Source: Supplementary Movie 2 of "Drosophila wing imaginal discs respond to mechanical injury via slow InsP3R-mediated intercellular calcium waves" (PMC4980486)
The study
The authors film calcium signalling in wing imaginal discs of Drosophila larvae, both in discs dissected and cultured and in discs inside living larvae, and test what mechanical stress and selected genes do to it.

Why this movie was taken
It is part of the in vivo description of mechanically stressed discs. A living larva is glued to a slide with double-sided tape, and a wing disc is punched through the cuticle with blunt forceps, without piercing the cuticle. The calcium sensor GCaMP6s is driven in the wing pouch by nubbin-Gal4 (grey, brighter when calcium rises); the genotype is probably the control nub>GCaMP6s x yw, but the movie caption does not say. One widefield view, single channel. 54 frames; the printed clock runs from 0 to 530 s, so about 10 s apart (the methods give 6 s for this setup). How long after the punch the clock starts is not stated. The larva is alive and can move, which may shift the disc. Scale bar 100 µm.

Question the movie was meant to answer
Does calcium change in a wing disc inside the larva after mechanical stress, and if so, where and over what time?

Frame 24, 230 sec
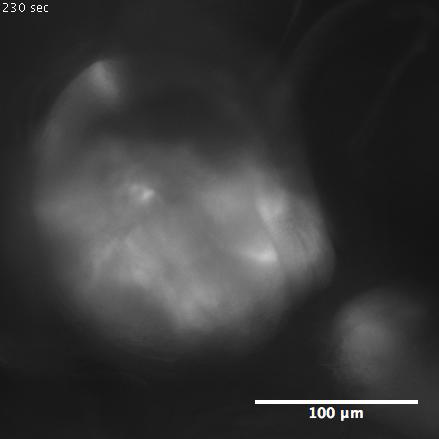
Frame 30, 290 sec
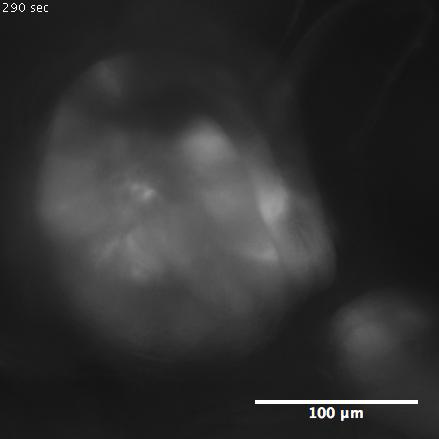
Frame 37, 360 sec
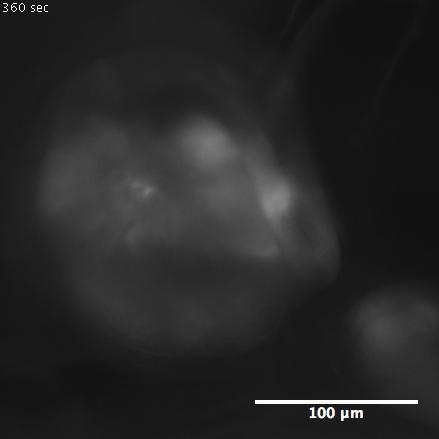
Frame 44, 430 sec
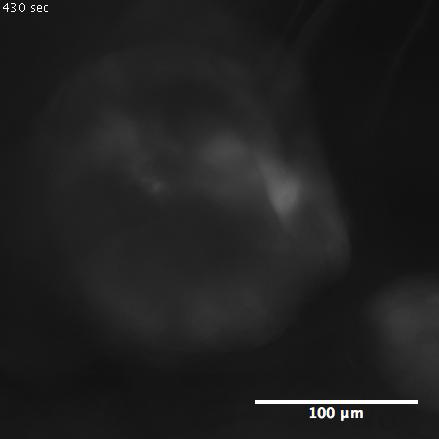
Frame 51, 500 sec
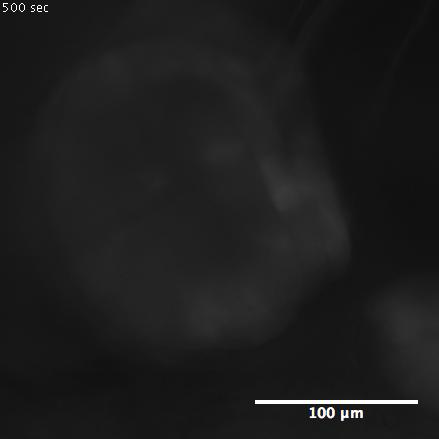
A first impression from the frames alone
Calcium shut-off follows a different spatial order from calcium onset. Frames: activity enters from several margins and a central patch and closes on an island near 200 s. Recovery instead crosses in one main direction, from the crescent side toward the late patch and fold. The former island loses signal earlier, relative to its start, than the central patch, so high-calcium durations differ about two-fold. Knowledge: in a simple relay with a fixed cell-autonomous transient, the recovery edge should repeat the onset order. Inference: shut-off is set by something graded across the pouch, such as decaying IP3, relaxing strain, pump strength or store depletion.

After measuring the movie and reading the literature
Calcium switches off in its own order
In one punched fly wing disc inside a living larva, calcium rose from several places that later merged but switched off as one sweep across the tissue, so some areas that lit up last stayed lit only about half as long as an area that lit up early.

Needed but missing: more punched discs filmed from before the punch, a recorded punch site, and sections that separate tissue layers. Without them the cause stays open, and the finding rests on one disc.

When a wing disc is punched inside a larva, calcium is already high in a crescent when filming starts. It then rises in a central patch and from the margins, closing on a dark island near 200 s. Do cells go quiet in the order they lit up?

In this event they do not. After correcting drift, the island was high for about 171 s, the patch seed for about 363 s and the late patch for 151 s. In 420 of 701 central blocks where onset could be timed, fall time rose only 0.34 s per second of onset (R2 0.16), while it ran steadily away from the crescent (rho -0.93), from 97 s to 405 s.

The same kind of measurement finds a fixed delay elsewhere: slope 0.87-1.05 in 4 of 4 waves of the cultured disc of Movie 1 and 0.94 in the recurrent in vivo wave of Movie 3. Movie 3's first filmed event was intermediate (0.63), with 189 of 337 blocks censored. So it is clear in 1 of 3 in vivo events, and it is not a rule for living or injured discs.

Several results weaken it. Including outer folds raises onset-offset rho to 0.43-0.67. Fixed grey thresholds shrink the gradient. A high fit to position also occurs in Movie 3 and under simulated haze, and two-fold duration spread also occurs in Movie 1. Only the low slope stands out. Blur, fading or a late start did not produce it from Movie 1 waves, and trachea stayed sharp.

The paper separates an immediate release, outlined in this crescent, from a later wave seeded in the central patch. Two merged responses explain the several origins, but not short pulses in late-recruited cells. A factor graded from the crescent side would, but nothing here tests IP3, strain, pumps or stores. Overlapping layers in a folded disc are the main rival.

The paper shows these frames in Figs 1d and 3a without describing recovery order. PMC5317010 already reports looser trailing edges and collapse of waves at full extension. New is the measured contrast in slope. Two close papers could not be opened.

The test: several punched discs, confocal, fall time regressed on onset and on distance from the punch. Slopes near 1 would end the claim.

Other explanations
1. Overlapping layers or folds in widefield (about 0.25): two transients summed in the patch look like one long pulse. For: patch is dim (56-59 grey vs 108 in the island), has a flat plateau and lies in a trough late on. Against: the gradient covers the whole central pouch and the speck keeps its own contrast to about 430 s. Cannot be excluded from one focal plane.
2. Fixed regional differences in pulse length (pumps, receptors, geometry) (about 0.12): would also set duration by place. For: Movie 1 durations also vary about two-fold across the pouch. Against: there the offset still follows onset; different disc, so not decisive.
3. Haze, fading or late start (about 0.06): with 50-85% blur, 30% fade and a cut start, Movie 1 waves kept slope 0.89-1.28 and rho 0.75-0.94. Haze subtraction in the main movie left slope at 0.18-0.41. Simulation used a travelling wave, not this geometry.
4. Focus or tilt sweep (about 0.05): trachea sharpness is flat, and recovery advances in frames 18-31, when drift is small. The trachea may not lie in the pouch's plane, so a local tilt is not fully excluded.
5. Simple relay with a fixed pulse (about 0.02): predicts slope 1. A 171 s pulse would end the seed at 200 s (seen 392); a 363 s pulse would end the island at 514 s (seen 322).

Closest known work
PMC5317010 (opened, passages): nearest. In imaginal discs the trailing edge of waves is less coordinated than the front, and at full extension the front collapses and low calcium spreads over the area crossed. Same: recovery need not copy onset. What is left as new: a measured onset-offset regression with slope well below 1 in one punched disc in vivo, beside slope near 1 in five other waves of the same paper.
PMC8601605 (opened, passages): wing disc model; gap junctions, pump and IP3 parameters alter signal duration or spread; no offset order in the passages read.
PMC4980486 (source, opened).
PMC4605135 and PMC5529297: tried, not in the open collection. They are the likeliest places for recovery-order data in wing discs, so absence from print is not established.
PMC6481807 (abstract only): sustained calcium events concentrate at corneal wound edges. PMC3629559 (abstract only): embryo wound flash via gap junctions.

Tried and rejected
Frame-to-frame drift replaced by a multi-lag fit (a check failed, a check worked). Position R2 dropped as evidence on its own, because Movie 3's recurrent wave and hazed Movie 1 also give 0.80-0.83. Two-fold duration spread dropped as a special feature, because Movie 1 has it too. The outer arc, rim and right fold were left out of the main regression as separate folds or censored; with them included rho rises to 0.43-0.67. Edge sharpness on the left falls as signal there disappears, so it was not used as a focus measure. Movie 7 not usable.

